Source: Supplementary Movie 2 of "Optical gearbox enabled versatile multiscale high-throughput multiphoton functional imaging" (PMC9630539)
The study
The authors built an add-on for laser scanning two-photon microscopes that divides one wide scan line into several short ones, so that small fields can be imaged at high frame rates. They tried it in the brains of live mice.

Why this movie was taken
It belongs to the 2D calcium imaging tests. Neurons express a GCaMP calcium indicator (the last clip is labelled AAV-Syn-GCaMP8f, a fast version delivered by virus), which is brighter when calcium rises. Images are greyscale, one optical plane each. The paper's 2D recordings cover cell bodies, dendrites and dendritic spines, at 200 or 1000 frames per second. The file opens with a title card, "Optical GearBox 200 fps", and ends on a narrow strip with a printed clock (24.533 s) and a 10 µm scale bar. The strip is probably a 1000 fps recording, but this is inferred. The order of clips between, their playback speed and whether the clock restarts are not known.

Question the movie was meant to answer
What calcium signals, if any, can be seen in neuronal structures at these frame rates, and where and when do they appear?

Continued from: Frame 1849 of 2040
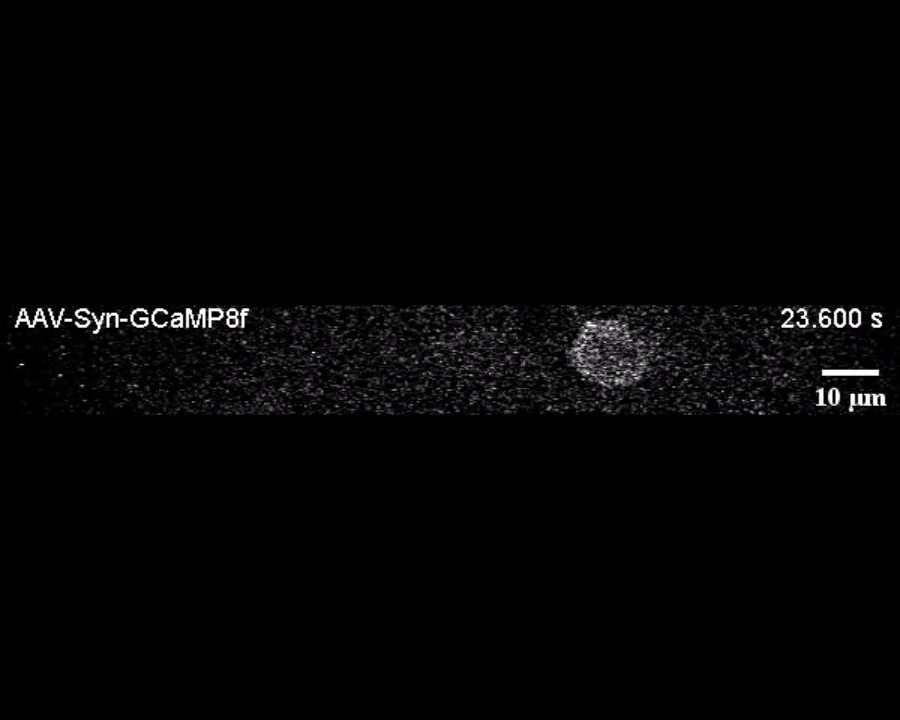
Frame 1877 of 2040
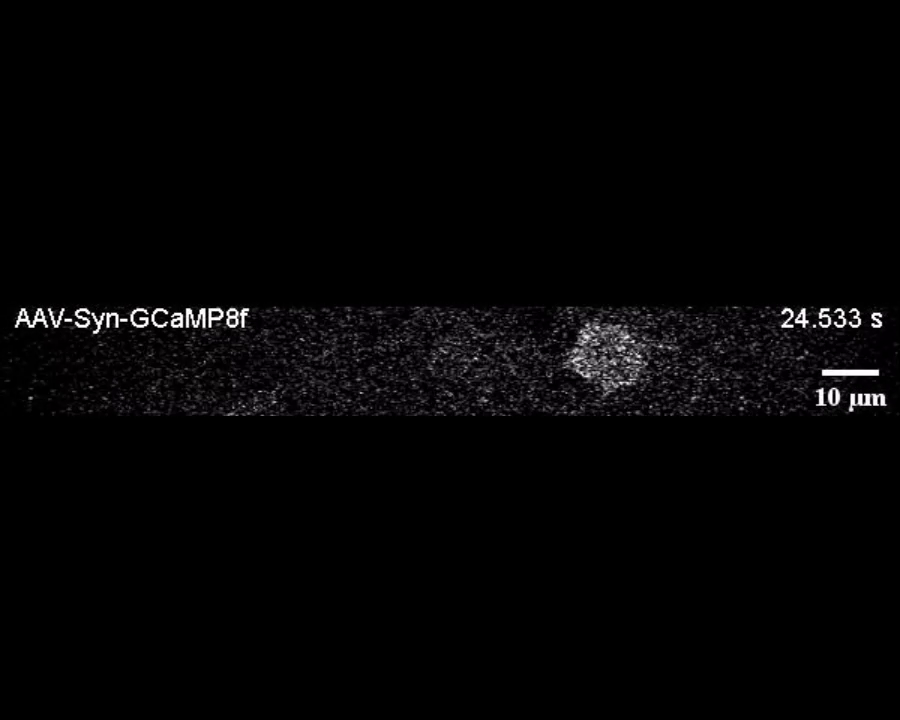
The first neuron stays active, and its calcium dips and rises again within a second. Its signal drops by about half from 23.6 to 24.0 s, recovers partly at 24.1 s and reaches a new, slightly higher peak at 24.533 s as a more filled body about 14 µm across. A rise over a few tenths of a second is well within GCaMP8f's reach, so a few more spikes probably reopened calcium channels before pumps and exchangers had restored the resting level. The rim leads again at 23.6 s and the centre is the brighter part at 24.0 s, as in the earlier bouts, which fits a nucleus that still holds calcium while the cytoplasm clears.

The second neuron gives a small transient of its own, starting at 23.7 s, highest near 23.9 s and nearly over by 24.3 s. It is about a sixth of this cell's earlier large event and its process does not visibly light up, so perhaps only one or a few spikes occurred. It peaks as the first cell dips, which favours separate activity over a tissue-wide signal.

A streak about 4 µm long, some 55 µm from the first cell, also brightens from 23.7 to 24.1 s. It is probably a short piece of dendrite or axon with local calcium entry; its parent cell cannot be traced.

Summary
Neurons in the mouse brain keep cytosolic calcium low. In other work, spikes open voltage-gated channels, calcium enters and binds GCaMP8f, and pumps and exchangers then restore the resting level. Here, scattered neurons brighten at different moments above dim neuropil, several of them repeatedly, probably reflecting separate bouts of firing.

In the 200 fps clip, a triangular, probably pyramidal, cell fires at 0.8, 37.9, 40.8 and 51.5 s, with weaker rises near 11, 45 and 50 s. A compact cell fires at 2.1, 32.5 and 59.7 s, and a ring-shaped cell at 4.0 s. A lower cell body fires in bouts at 14.4, 17.6, 24.0, 26.4 and 30.7 s. A probable dendrite lights up at 9.9 s without the triangular cell beside it, and at 40.8 s together with it.

In the 1000 fps clip, whose clock restarts, one cell peaks near 1.9 and 6.0 s, most strongly near 17.8 s, and again at 23.6 and 24.5 s, then decays to rest by about 28 s. Its neighbour fires at 11.6, 12.4 and, with a thin process, 13.9 s, and weakly at 23.9 s. The field hardly moves sideways; small focal changes cannot be excluded but do not explain brief rises of single cells.

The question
The movie answers this partly. It shows calcium signals in cell bodies and a few dendrite-like processes, at different times in different cells. At 200 fps they appear between frames 121 and 1017, clearest near frames 153 (2.1 s), 269 (9.9 s), 517 (26.4 s), 689 (37.9 s), 733 (40.8 s) and 893 (51.5 s). At 1000 fps they appear from frame 1141 and are clearest near frames 1557 (13.9 s), 1673 (17.7 s) and 1877 (24.5 s); both cells are quiet by the last images, near 29.9 s. No dendritic spine can be identified. Onsets at the millisecond scale are not resolved, because the clock advances about 67 ms per movie frame in the first clip and 33 ms in the second, and peak times here are good to about 0.3 and 0.15 s. Spikes were not recorded, and photon noise and possible focal shifts limit judgement of signal size.

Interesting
The first cell of the 1000 fps clip brightens as a ring and then fills. In its largest bout the centre rises about 0.3 s after the rim and falls to half about 0.8 s after it, and earlier bouts show a similar order. Calcium probably reaches GCaMP8f in the nucleus with a delay; a shift of focus would have to recur at each bout. Confidence is moderate. A calcium-insensitive red nuclear marker, imaged alongside a nuclear-targeted GCaMP, would test this.

The same cell fades over about five seconds after 17.8 s, far longer than jGCaMP8f's decay in other work, even after ten spikes (PMC12045362). Firing may have tapered off, or calcium clearance may be slow. Confidence is moderate to high that the indicator alone does not explain it. Simultaneous cell-attached recording would show the spikes.

The dendrite below the triangular cell is active without it at 9.9 s, with it at 40.8 s, and silent during its strong bouts at 37.9 and 51.5 s. It may belong to another neuron, or have local spikes of its own; confidence is moderate that it is not simply driven by that cell body. A structural marker and a volume image would show whose dendrite it is.

The second cell's process lights up with its body at 13.6–13.9 s and is lost by 14.7 s, when the body has only just halved. Back-propagating spikes followed by faster dendritic clearance could explain this, but noise could hide a remaining signal. Confidence is moderate. Full-rate traces from both compartments, during evoked spikes, would test it.

